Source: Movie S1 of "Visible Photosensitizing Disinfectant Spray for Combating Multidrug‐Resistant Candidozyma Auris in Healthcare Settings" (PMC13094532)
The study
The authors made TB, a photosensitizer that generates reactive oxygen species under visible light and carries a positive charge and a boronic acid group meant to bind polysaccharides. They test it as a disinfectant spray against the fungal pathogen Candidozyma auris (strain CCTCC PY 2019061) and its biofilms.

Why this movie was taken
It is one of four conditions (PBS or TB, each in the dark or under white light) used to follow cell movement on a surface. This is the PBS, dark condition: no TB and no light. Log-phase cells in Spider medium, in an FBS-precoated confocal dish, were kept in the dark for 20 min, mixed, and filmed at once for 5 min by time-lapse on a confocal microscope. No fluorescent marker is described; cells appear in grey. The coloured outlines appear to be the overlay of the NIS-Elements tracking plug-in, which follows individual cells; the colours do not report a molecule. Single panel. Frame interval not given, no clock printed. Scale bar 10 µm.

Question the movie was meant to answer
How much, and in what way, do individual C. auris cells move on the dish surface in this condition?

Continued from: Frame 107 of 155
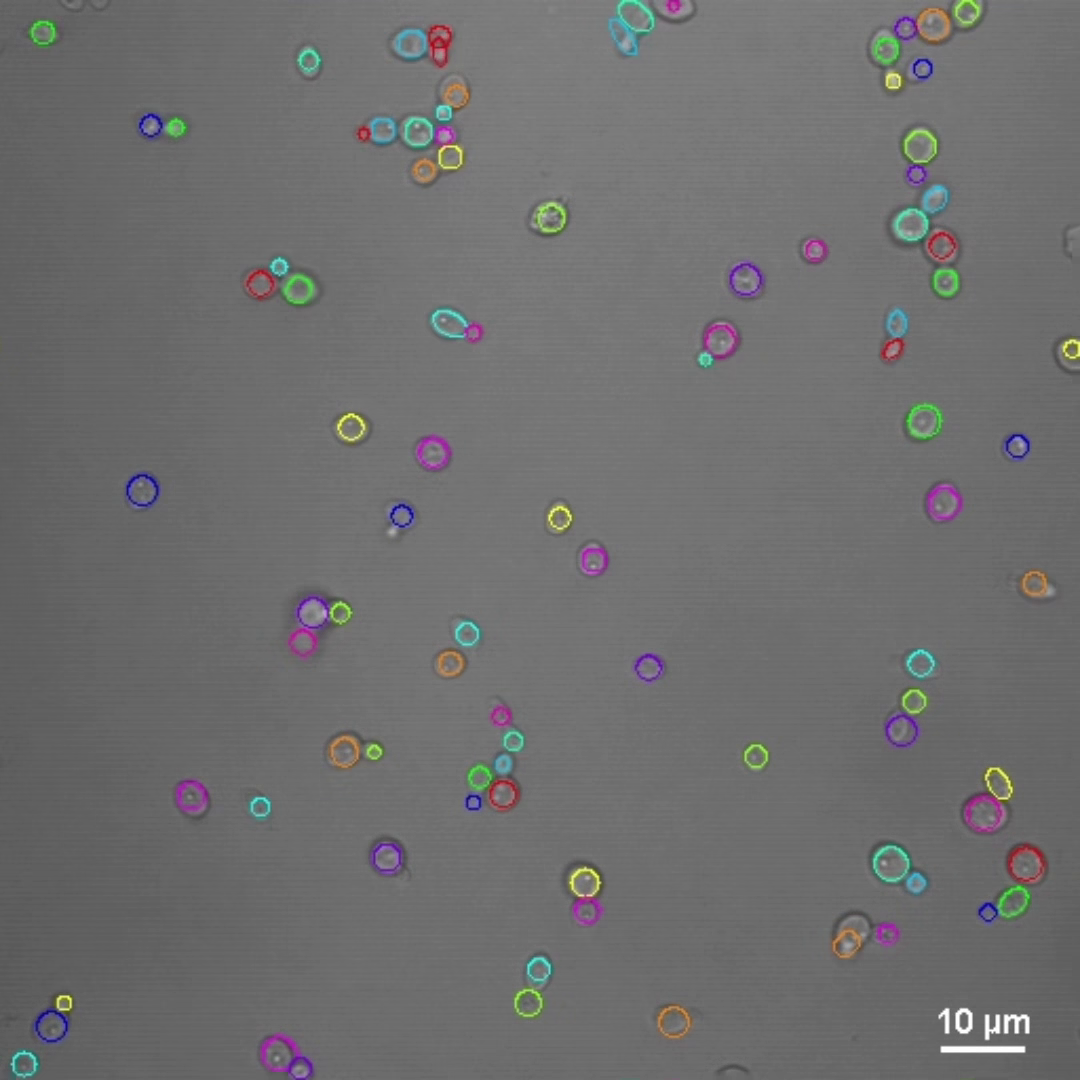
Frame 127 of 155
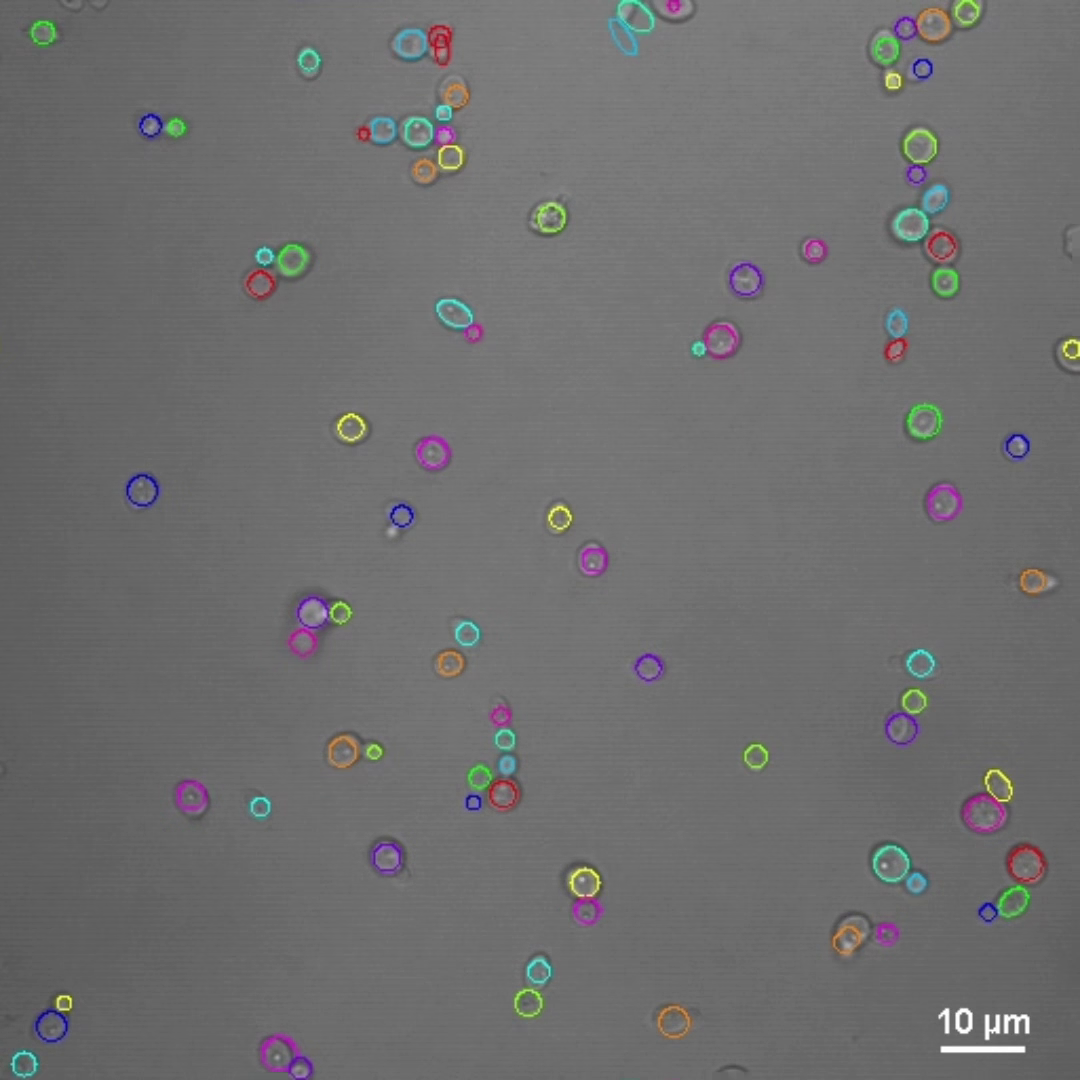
The loose *C. auris* bodies are still turning on their anchors, and one pair shifts as a whole. At the field's edge, both members of the elongated pair leave their tracked outlines near frame 120. The bright smaller body moves about 3 µm outward and comes to lie where its partner had been, while the partner has apparently slid or tilted out of view. This is the closest approach to lost grip so far; a flip on one remaining contact would look similar.

In the three-body cluster at left, the large cell swings about 43° (3.5 µm) around its pinned neighbour in steps until about frame 124. The small body turns a similar 37° with little change in spacing, so hopping between two fixed positions was too simple, and the case against a single unit is weaker. Probably both ride on one flexible contact.

The elongated budded cell tilts back by about 25° around its fixed bud, further support for the bud as anchor. The large mother's bud swings back and forth, then jumps about 40° at frame 124, its furthest position yet.

Most of these moves share a general direction, so slight flow cannot be excluded. Their different timing, and two chain cells shifting oppositely by roughly 1 and 0.5 µm, still favour local thermal motion. Most other cells stay anchored.

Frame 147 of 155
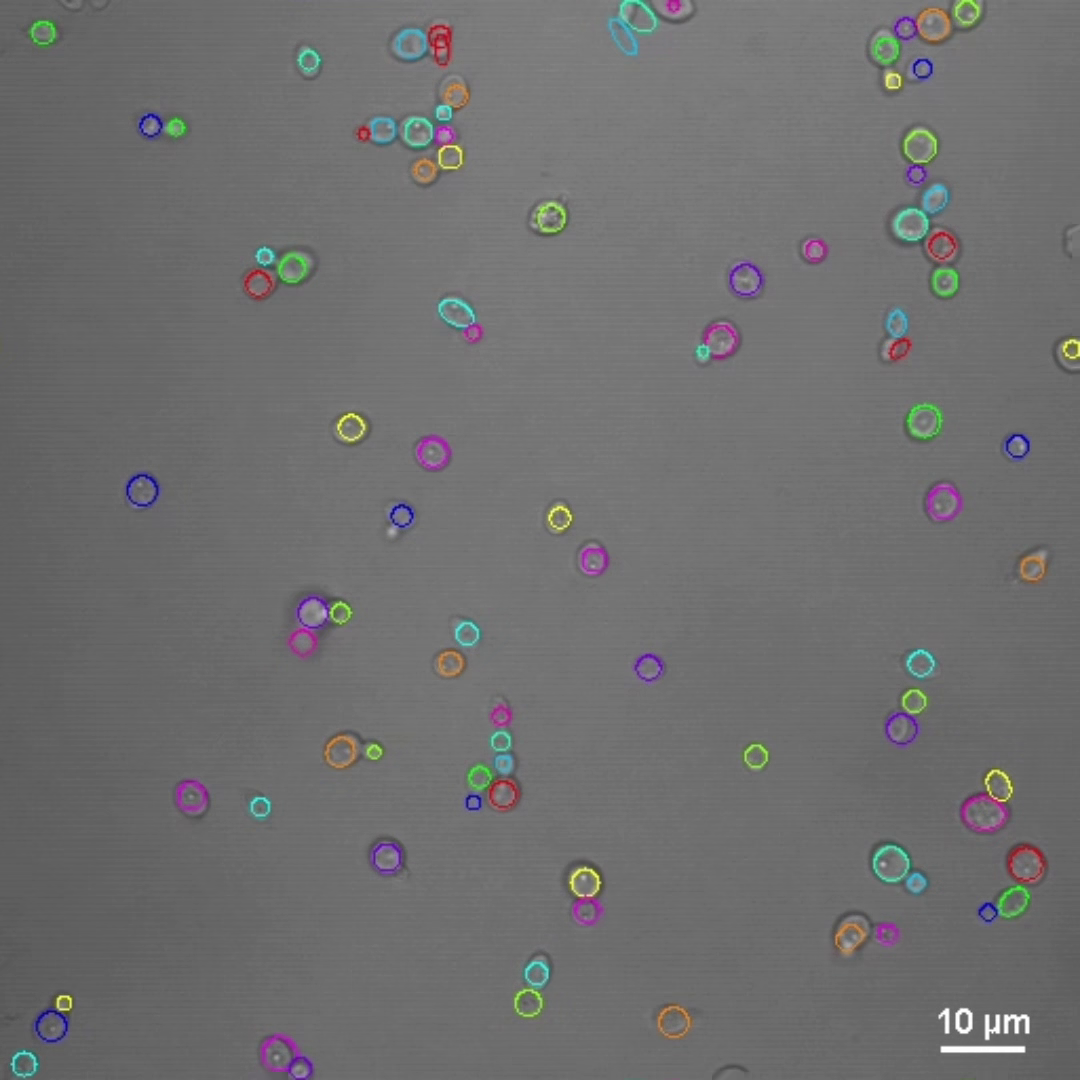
Thermal jostling still moves only the weakly anchored *C. auris* bodies, and this interval weakens the case for flow. Between about frames 140 and 147, the large cell in the three-body cluster at left turns about 14° (1 µm) around its pinned neighbour, while the edge cell and the large mother's bud move in a roughly opposite direction. The small body in that cluster stays put, so coupling through one shared contact, my last suggestion, is at best loose.

The large mother keeps her place as her bud swings about 35–40° by frame 137, then turns back, mostly between frames 140 and 144. This is reversible turning on one anchor, probably a small adhesion patch under the mother.

The budded cell at the far edge makes its largest move so far: its body shifts about 1.7 µm and its bud turns roughly 50°. Probably the unit pivots about an off-centre contact. Most other cells remain anchored.

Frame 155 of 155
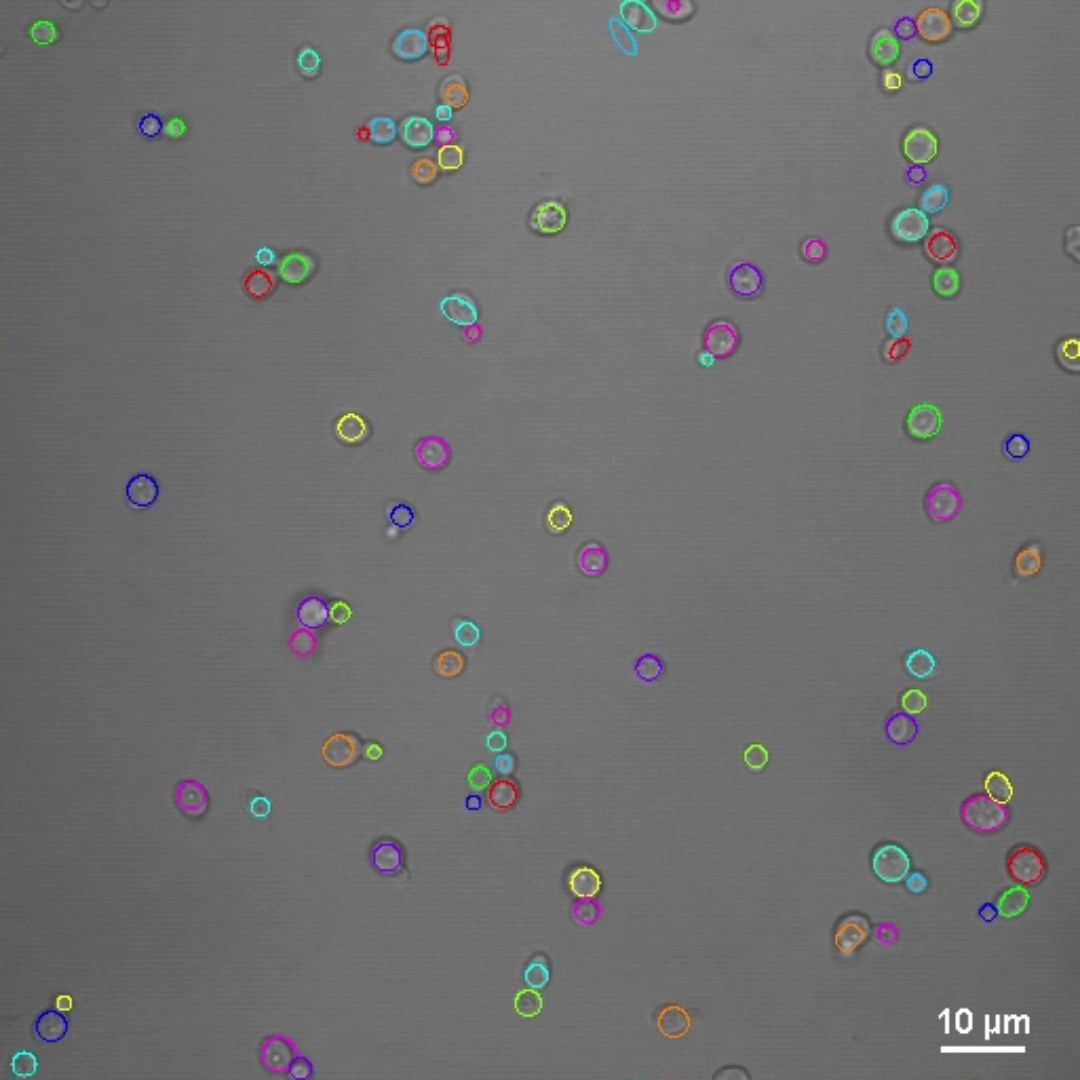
Untreated *C. auris* ends the movie with most cells pinned, as at the start, and a few weakly held bodies rocking. In the three-body cluster at left, the large cell swings about 0.6 µm around its neighbour by frame 150 and is back by frame 154, while the small body stays put. The large mother holds still as her bud turns about 20° in two steps. The elongated cell tilts roughly 10° around its fixed bud, the edge cell shifts nearly 1 µm, and one middle chain cell slips about 0.5 µm. The displaced elongated pair at the field's edge has not returned; its visible body rocks by under 1 µm. The directions differ, again favouring thermal jostling over flow.

As a baseline, PBS in the dark shows confined, mostly reversible motion of up to a few micrometres, with no clear migration across the dish. Adhesion, probably through wall adhesins and serum proteins, seems to set which bodies can move. Because some tracks follow buds or shift relative to cell bodies, displacement here need not mean detachment or active motility.

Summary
*C. auris* has no flagella and cannot crawl, so its movement on the dish reflects a contest between thermal jostling and adhesion. If the movie spans the five minutes evenly, its 155 frames hold about 37 distinct pictures, one every 8 s or so. Most cells were already held by frame 13 (about 23 s) and stayed so to the end. Serum proteins and wall adhesins probably provide the grip.

Loosely held bodies moved around neighbours that stayed put. One large mother kept her place while her bud swung roughly 110° around her between frames 1 and 127 (about 4 min), with reversals, then came partly back. In the three-body cluster at left, the large cell rocked from the first pictures onward and stood about 4 µm from its start at frame 127, before partly returning. In the elongated pair at the upper edge, the smaller cell swung by 2–5 µm, and near frame 120 the pair shifted about 3 µm and partly left view. A budded cell at the far edge turned late, its body ending about 3 µm from where it began. Mixed directions and timing favour local jostling over flow. I saw no hyphae, and no clear detachment except possibly in that elongated pair.

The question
Most untreated cells barely move: isolated cells stay within a few tenths of a micrometre, while about ten of more than 80 outlined bodies shift by roughly 1 µm or more. These bodies pivot, rock or slip beside anchored partners, and none migrates across the dish.

The movie answers this partly. Frames 1, 87, 127 and 155 show the pattern clearly. Exact displacements are less secure, because the time scale is inferred, motion faster than about 8 s is missed, and some tracks are wrong. The large cell of the three-body cluster swings out of its outline around frames 21–42. In the elongated pair at the upper edge, the lower outline misses its cell's swings and is empty from about frame 120, when the upper one is half empty, so those tracks understate the movement. Any effect of TB or light needs the other three movies.

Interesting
1. The visible movers sit almost entirely in budded cells or clusters. Partners may be lifted off the dish, leaving one anchor per unit. I am moderately sure, but a round single cell could spin unseen. Sparse beads on the wall would reveal spinning, and z-stacks would show which bodies touch the dish.

2. The anchor differs between units: one large mother holds while her bud swings, whereas an elongated mother tilts around her fixed bud. Adhesion may be patchy, or differ between old and new wall, though chance contact could explain two cases. Adhesin labelling, *SCF1* deletion and uncoated dishes would test this.

3. In the three-body cluster, both loose bodies had turned about 45–50° around the anchored cell by frame 127, at nearly constant spacing, but later moved separately. This suggests a flexible link, either incomplete separation or sticky walls; in other work, the adhesins Als5 and Scf1 mediate cell–cell sticking in *C. auris* (PMC10984083). I am unsure which. Septum staining with calcofluor white, chitinase treatment and faster imaging could distinguish them.

